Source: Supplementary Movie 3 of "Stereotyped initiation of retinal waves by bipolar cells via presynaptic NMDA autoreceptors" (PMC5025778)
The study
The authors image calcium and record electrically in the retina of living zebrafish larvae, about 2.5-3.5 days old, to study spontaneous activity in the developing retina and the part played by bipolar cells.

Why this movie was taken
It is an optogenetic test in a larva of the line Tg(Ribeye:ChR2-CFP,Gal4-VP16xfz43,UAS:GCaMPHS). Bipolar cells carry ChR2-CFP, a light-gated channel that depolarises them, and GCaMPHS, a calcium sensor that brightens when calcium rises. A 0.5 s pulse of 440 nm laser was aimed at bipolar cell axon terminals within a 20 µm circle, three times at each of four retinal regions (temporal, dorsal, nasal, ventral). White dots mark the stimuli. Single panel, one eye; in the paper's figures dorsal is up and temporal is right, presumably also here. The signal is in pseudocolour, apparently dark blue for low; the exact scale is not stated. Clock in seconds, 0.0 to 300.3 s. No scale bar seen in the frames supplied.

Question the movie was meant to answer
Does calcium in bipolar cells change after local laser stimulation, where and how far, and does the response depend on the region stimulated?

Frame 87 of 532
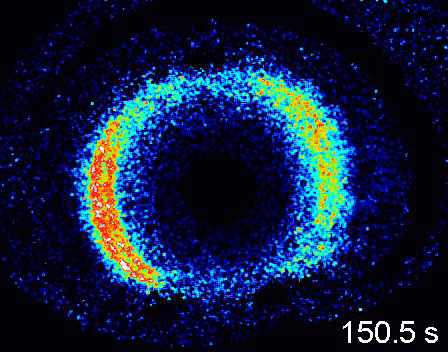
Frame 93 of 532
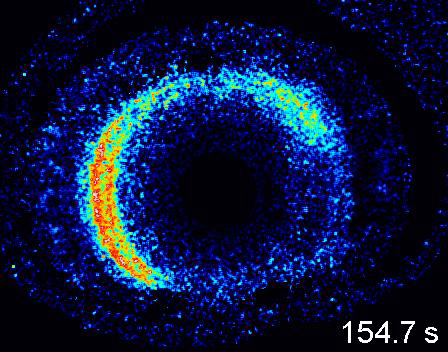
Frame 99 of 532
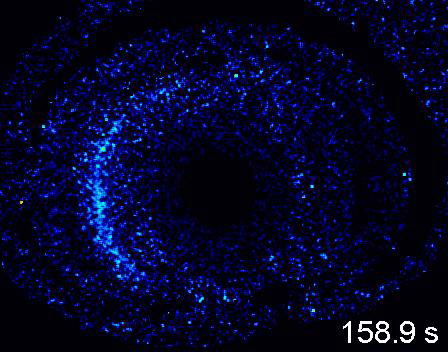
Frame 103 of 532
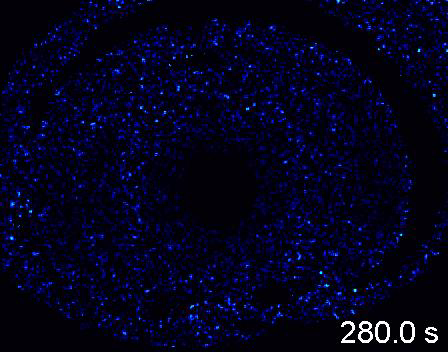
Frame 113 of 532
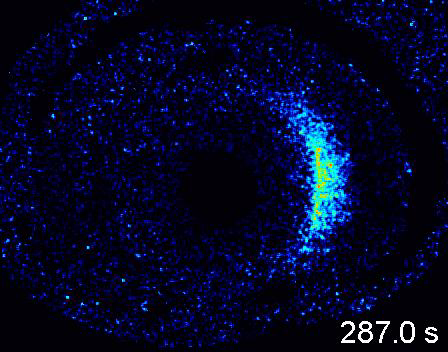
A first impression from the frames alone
Shut-off order is fixed by region and independent of where the wave began. Temporal terminals empty first and nasal terminals last in every wide event, whether the pulse was temporal, dorsal or nasal. After the third nasal pulse, temporal terminals joined last yet emptied first. A wave in which each patch stays active for the same time should end in the order it began. A nasal-temporal difference in inhibition, channel inactivation, vesicle supply or sensor load could set the order instead. The order is seen in the frames; the causes are inference. Saturation of the strong nasal signal could exaggerate the delay.

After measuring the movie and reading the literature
Retinal waves end temporally before nasally
In one zebrafish larva's eye, four of four wide calcium waves went out on the temporal side 3.5 to 5.5 seconds before the nasal side, even the one wave that rose first on the nasal side.

Bipolar-cell terminals in the young zebrafish retina produce calcium waves that usually start on the temporal side. The first reader noticed that, wherever a wave was triggered, temporal terminals went dark first and nasal ones last.

The strongest tests cannot be run: only one eye has waves triggered away from the temporal side, one dorsal and one nasal, and there are no raw data, drug endings or regional voltage recordings. One test also limits the claim. In Movie 1, three of three waves ended ventrally first and dorsally last.

What holds is temporal before nasal: 4 of 4 waves in this eye and 8 of 8 over three movies. In this eye the temporal arc half-fell at 9.0-11.2 s and the nasal arc at 14.3-15.1 s, a lag of 3.5-5.5 s. Temporal was the earliest sector in 4 of 4; nasal was latest in 3 of 4, with dorsal-nasal level in the fourth. Shut-off maps agreed between the four waves (rank correlation 0.93-0.996) better than onset maps (0.08-0.84). In the nasal-pulse wave nasal terminals rose ahead of temporal ones, by less than one frame, yet outlasted them by 3.5 s.

Brightness does not explain it: few pixels are clipped, amplitude-matched pixels keep a 2.9-5.1 s lag, and dim dorsal terminals outlast bright temporal ones. The nasal fall is delayed, not slower.

Two statements need correcting. Temporal terminals did not join last after the nasal pulse; dorsal and ventral arcs did. And shut-off is not independent of onset: it shifts about half a second per second (0.54, 0.32-0.67). Better: in this eye each region has its own active time, 7-8.5 s temporal and 10-12 s nasal. Region explains 97% of shut-off variance, equal duration 35%.

Evidence against a shared rule: off-maps of the other eyes match this one only moderately (0.54-0.69); the nasal-temporal duration gap in Movie 1 is -1.4, +0.25 and +1.7 s; and Fig. 5e shows temporal calcium staying above nasal after NMDA uncaging. A spreading shut-off front or uneven sensor load could also contribute. Inhibition, run-down and uptake are untested; the drug panels stop too early.

The nearest paper is the source itself. It displays the order in Figs 1c, 2a and Supp. Fig. 2, and I found no comment on it. Eight searches found no report of it. What is left as new is modest: one eye in which waves with different triggers end in nearly the same sequence.

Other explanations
(1) Equal duration everywhere, order inherited from onset. Against: 35% of variance here; the nasal-pulse wave ends in the opposite order to nasal versus temporal onset. For: Movie 1, where all waves began temporally and one has rho 0.80. Sole cause in this eye 0.07; still viable for Movie 1.
(2) Clipping or a brighter nasal signal. Against: clipping at most 4%; amplitude-matched lags 2.9-5.1 s; dim dorsal outlasts bright temporal in 4 of 4. 0.03.
(3) A shut-off front spreading both ways round the ring from the temporal side. For: off times rise smoothly from 345 degrees to the nasal side; slope below 1. Against: a smooth gradient of local durations looks the same. Not separable; 0.2.
(4) Sensor or buffer load varying by region. For: calcium only; expression is uneven and differs by eye, which could also explain why Movie 1 differs. Against: equal fall steepness; temporal-before-nasal also without ChR2 and with GCaMP1.6. 0.15.
(5) Causes beneath region-set duration: temporal inhibition, channel or NMDA-receptor run-down, uptake. All untested: picrotoxin and DL-TBOA panels stop before the wave ends. The larger temporal NMDA response (Fig. 5c) is compatible with earlier run-down, but this is inference.

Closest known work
Nearest, opened: PMC5025778 (source). Same eyes and waves; it reports temporal bias in initiation and NMDA response, and displays temporal-before-nasal ending in Figs 1c, 2a and Supp. Fig. 2 without comment. New here: measured off-maps per wave, and the test against start site in one eye.
PMC4861735 (glutamatergic wave review, opened by keyword only): lateral spread and bipolar drive in mouse; no hits for 'terminat', 'duration', 'nasal', 'refractory'.
Abstract openings only, not opened: PMC7759856 and PMC3812233 (bipolar-driven waves, inhibition), PMC9938278 (model with direction bias), PMC7383236 and PMC7416113 (regional asymmetry of light responses in larval zebrafish), PMC9674780 (cardiac repolarisation gradients; the same general idea in another tissue).

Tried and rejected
Clipping and brightness: amplitude-matched pixels, fixed low threshold, 20% of peak and fraction of pixels above a colour level kept temporal before nasal wherever values were returned; the last output line was cut off. Slow nasal clearance: rejected. ON/OFF depth: inner and outer strips agree within about 0.5 s. Stimulus dot masked; title cards and time gaps lie outside the measured waves. Rejected from my own first version: 'always temporal first and nasal last' across movies, because Movie 1 breaks it in 3 of 3 waves. Movie 1's within-sector slope is 0.34 (-0.10 to 0.54), so onset dependence there is unresolved.

